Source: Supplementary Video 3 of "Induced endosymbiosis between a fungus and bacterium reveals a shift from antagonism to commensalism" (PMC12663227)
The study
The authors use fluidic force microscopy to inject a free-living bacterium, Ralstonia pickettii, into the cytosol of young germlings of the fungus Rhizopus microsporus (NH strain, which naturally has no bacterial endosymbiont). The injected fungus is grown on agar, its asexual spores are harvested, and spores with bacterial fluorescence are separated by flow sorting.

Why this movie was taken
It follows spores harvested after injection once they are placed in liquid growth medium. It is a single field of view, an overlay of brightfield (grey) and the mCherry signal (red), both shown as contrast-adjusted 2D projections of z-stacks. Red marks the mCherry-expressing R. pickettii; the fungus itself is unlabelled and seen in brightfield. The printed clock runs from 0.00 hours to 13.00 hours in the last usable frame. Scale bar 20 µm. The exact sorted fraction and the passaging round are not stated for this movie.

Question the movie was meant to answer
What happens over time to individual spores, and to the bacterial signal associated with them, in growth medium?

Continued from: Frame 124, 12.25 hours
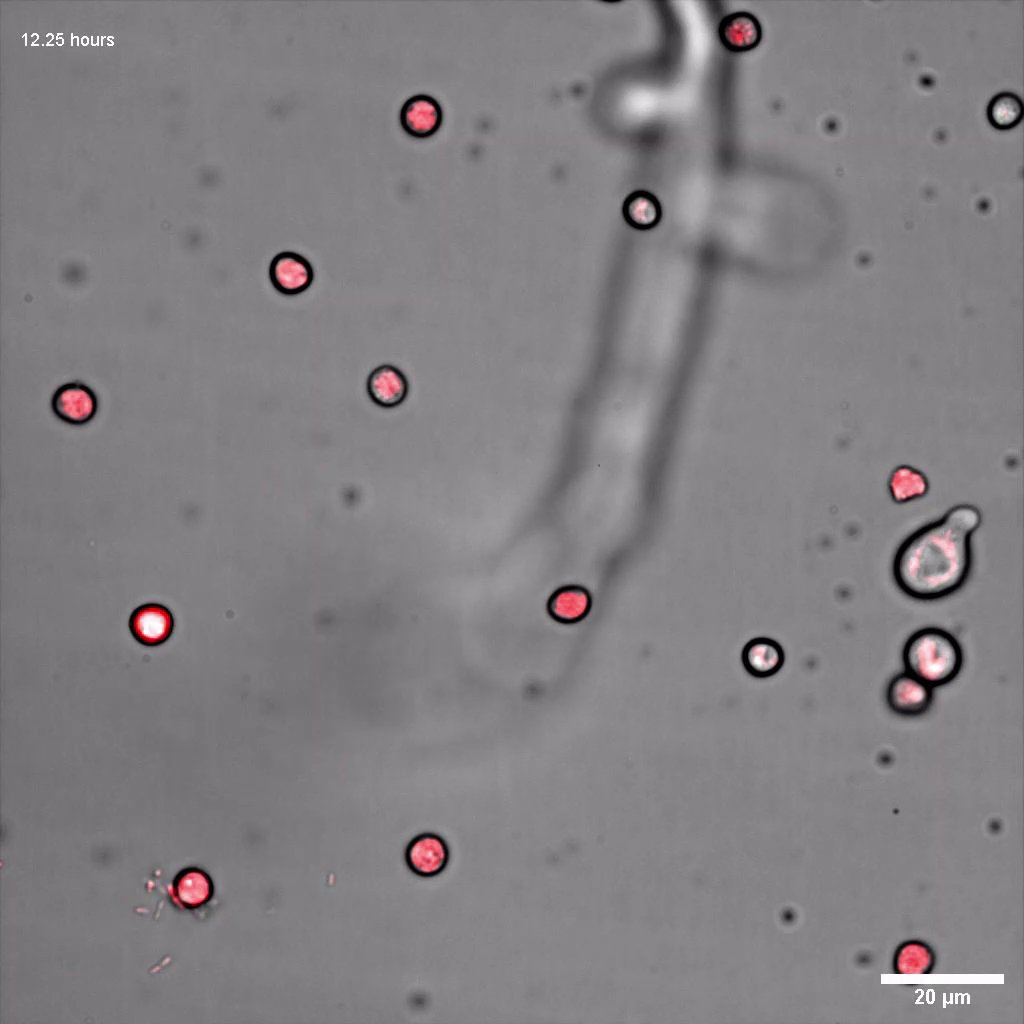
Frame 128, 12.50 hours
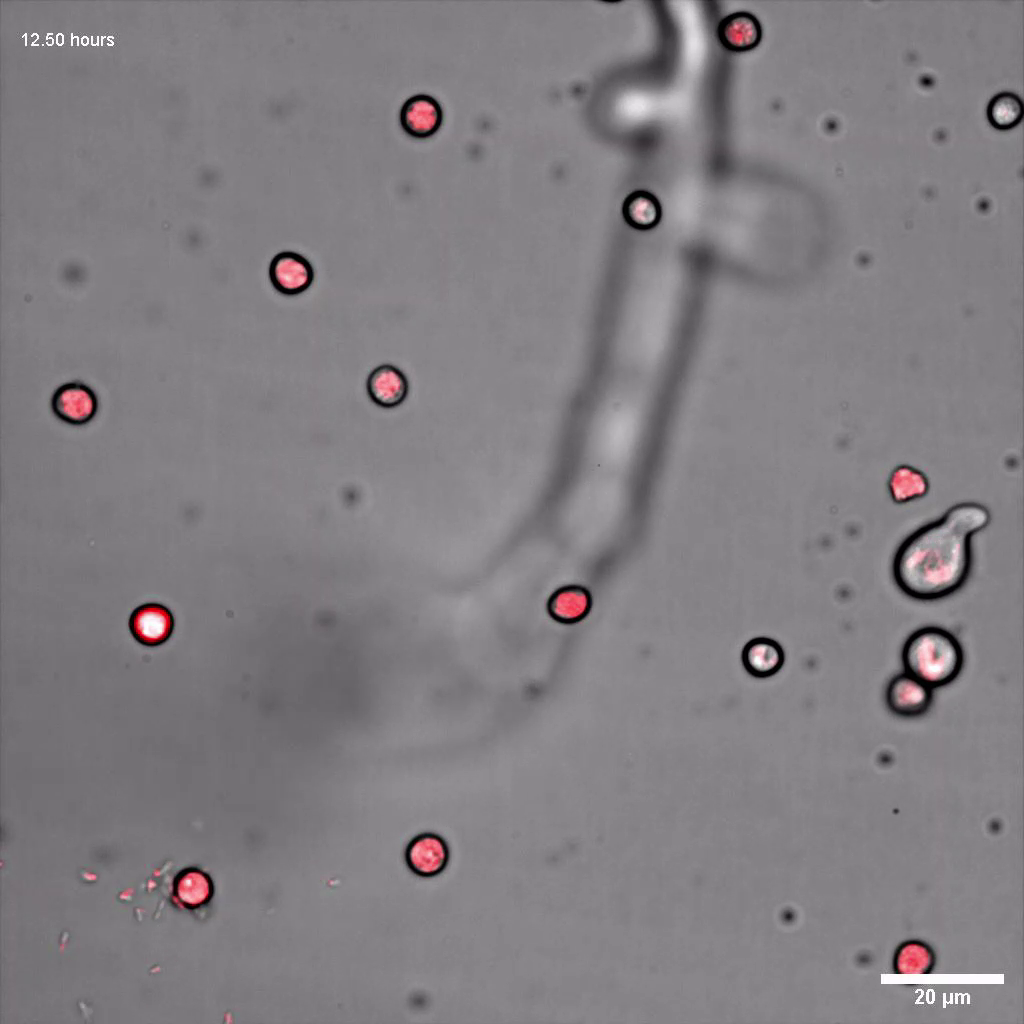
The germinating spore has settled into polarised growth. Its germ tube lengthens from about 5 to 7–8 µm, turning from a rounded bud into a narrower finger that bends to one side, while the spore body stays about 12 µm wide. Wall delivery is therefore probably concentrated at the tip. The mCherry-labelled bacteria have regrouped from streaks around the vacuole-like zone into patches deeper in the body. None is evident in the tube, so entry into the new growth is still unproven.

Around the leaking spore, more labelled rods are now visible, some over 20 µm away. Dispersal continues, and the higher count suggests further release or multiplication, though swimming into the imaged depth could add to it. The spore keeps its size and signal.

The hypha shifts sideways by about 2 µm, its side branch does not clearly lengthen, and the blurred shadow beyond its far end spreads, so growth out of focus remains likely. The upper touching spore is still widening, by about 0.2 µm to a little over 10 µm, with no tube yet; the others remain ungerminated.

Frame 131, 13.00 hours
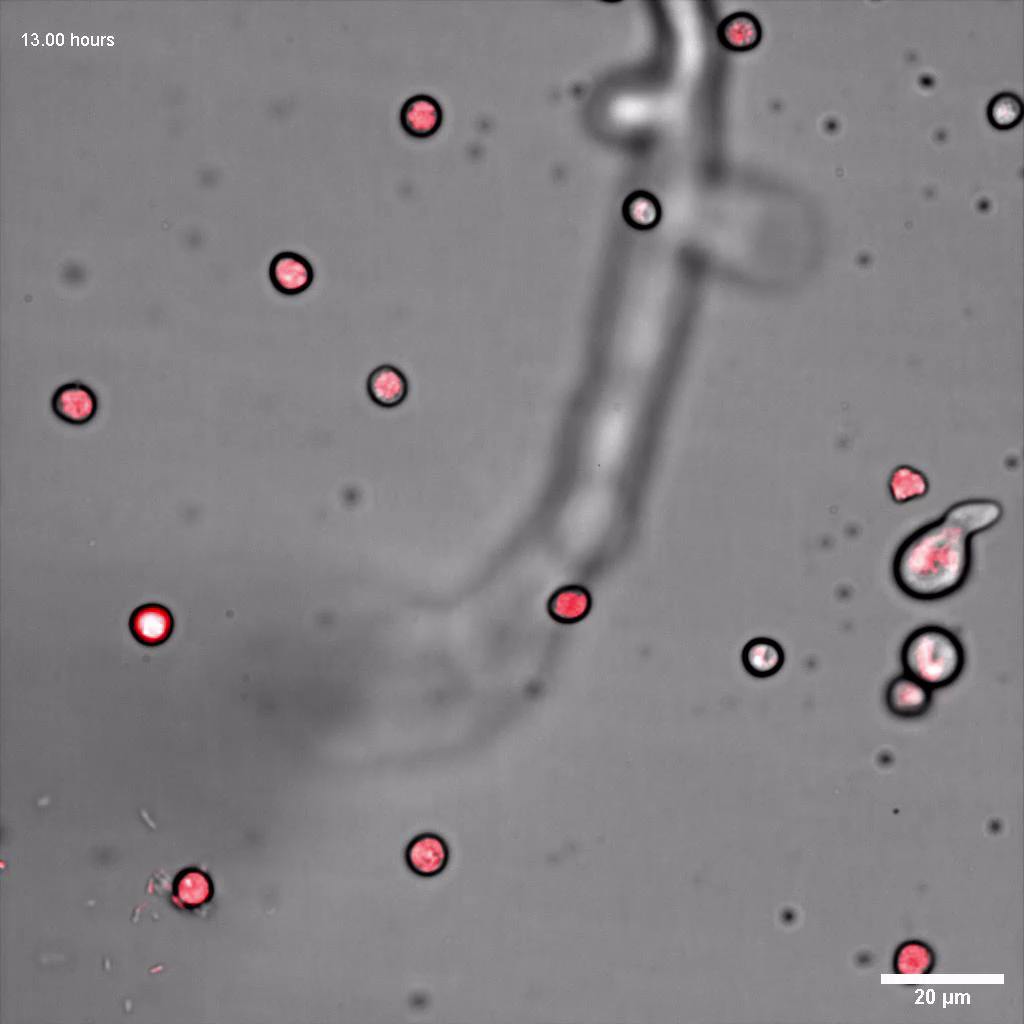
The germinating spore keeps extending by polarised growth: its germ tube lengthens from about 7–8 to 9–10 µm, slow but steady, and straightens outward while the body stays the same size. Its bacteria form a broad central mass by 12.75 hours, then a streaked one reaching the neck by 13.00. Cytoplasmic flow or an enlarging vacuole may be pushing them there, but the tube has no clear mCherry, so transmission into new growth remains unproven.

Around the leaking spore, rods keep changing places, but fewer carry clear mCherry, so the higher count at 12.50 hours was not a sustained rise. One rod that stays put remains labelled, so many pale rods may simply have moved between exposures.

The upper touching spore swells on, to about 10.6 µm, without a tube, while the hypha mainly shifts sideways as its out-of-focus shadow deepens. By 13 hours, one tracked spore has germinated and another is following it through even swelling, both partly loaded. The heavily labelled spores remain ungerminated, but so do several lightly loaded ones that have by now lost most of their mCherry, so load alone does not explain arrest.

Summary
*Rhizopus* spores break dormancy by swelling evenly and then polarising into a germ tube; here each also carries *R. pickettii*. At 0.00 hours all 17 spores carry mCherry at differing loads. For about 4 hours none clearly grows, although their labelled contents rearrange. A partly loaded spore then swells from 6.4 to about 12 µm, at up to 0.9 µm per hour, a vacuole-like zone appearing among its bacteria. Its body stops widening as it polarises near 11.75–12.00 hours, and it has a 9–10 µm germ tube by 13.00. The upper touching spore swells clearly from about 8 hours and is still widening, at about 10.6 µm, without a tube. In two heavily loaded spores mCherry rises from about 5 hours instead: one gains an external tuft by 7.25 hours, which becomes labelled rods by 10.00 and disperses; the other brightens up to its wall. Four other spores lose most of their mCherry. A hypha from an unseen parent enters at about 10.25 hours and branches, showing that the medium supports growth. The other spores stay ungerminated.

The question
The movie answers this largely by showing different fates: one spore germinates (6.25, 10.75 and 13.00 hours), one swells late, and 15 show no clear growth. Bacterial signal persists in the germinating spore and reaches its neck, but none is evident in the tube, so transmission is not shown. At one ungerminated spore, labelled rods appear outside and spread (10.75 and 13.00 hours), consistent with escape and growth in the medium. Both growing spores were partly loaded, but other lightly loaded spores stayed arrested. In the study's companion movie of spores passaged for 20 rounds, most of eight spores, including one unlabelled, have germ tubes by about 6 hours, and labelled bacteria appear in some tubes. Germination here is thus late and rare by comparison, but conditions may differ. With so few spores and no bacteria-free control in this field, the movie cannot say whether bacteria cause the arrest. Stable mCherry cannot prove bacterial viability inside spores.

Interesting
1. One ungerminated spore brightens until mCherry fills it out to the wall (slight at 6.25, strong at 10.75 and 13.00 hours); its signal reaches at least 1.6 times what its fading neighbours predict, and its outline rounds up. Bacteria may have overgrown a dying host, or lysed and released mCherry. The rise is fairly certain, its cause is not. Unadjusted z-stacks, a fungal viability dye and electron microscopy would test this.

2. Rods appear around a spore that keeps its size, and its own mCherry rises from about 5 hours, before the tuft at 7.25. That order favours multiplication inside followed by exit through a local wall breach, but growth from a few bacteria on its surface is not excluded. Surface antibiotic treatment or external antibody labelling before culture, plus wall imaging, could separate these. Plating would test whether pale rods lack mCherry.

3. Four ungerminated spores lose mCherry far faster than the rest, including the one the hypha crosses, the one beside the touching pair and the lower touching spore. They end with about a tenth to a third of the signal that bleaching in their neighbours predicts, and spores of similar starting brightness fade much less. Display cut-off and focus may exaggerate the loss, but shared bleaching cannot explain it. The host may be clearing bacteria, or the bacteria may be dying and breaking down. Raw mCherry intensity and bacterial viability counts would test this.

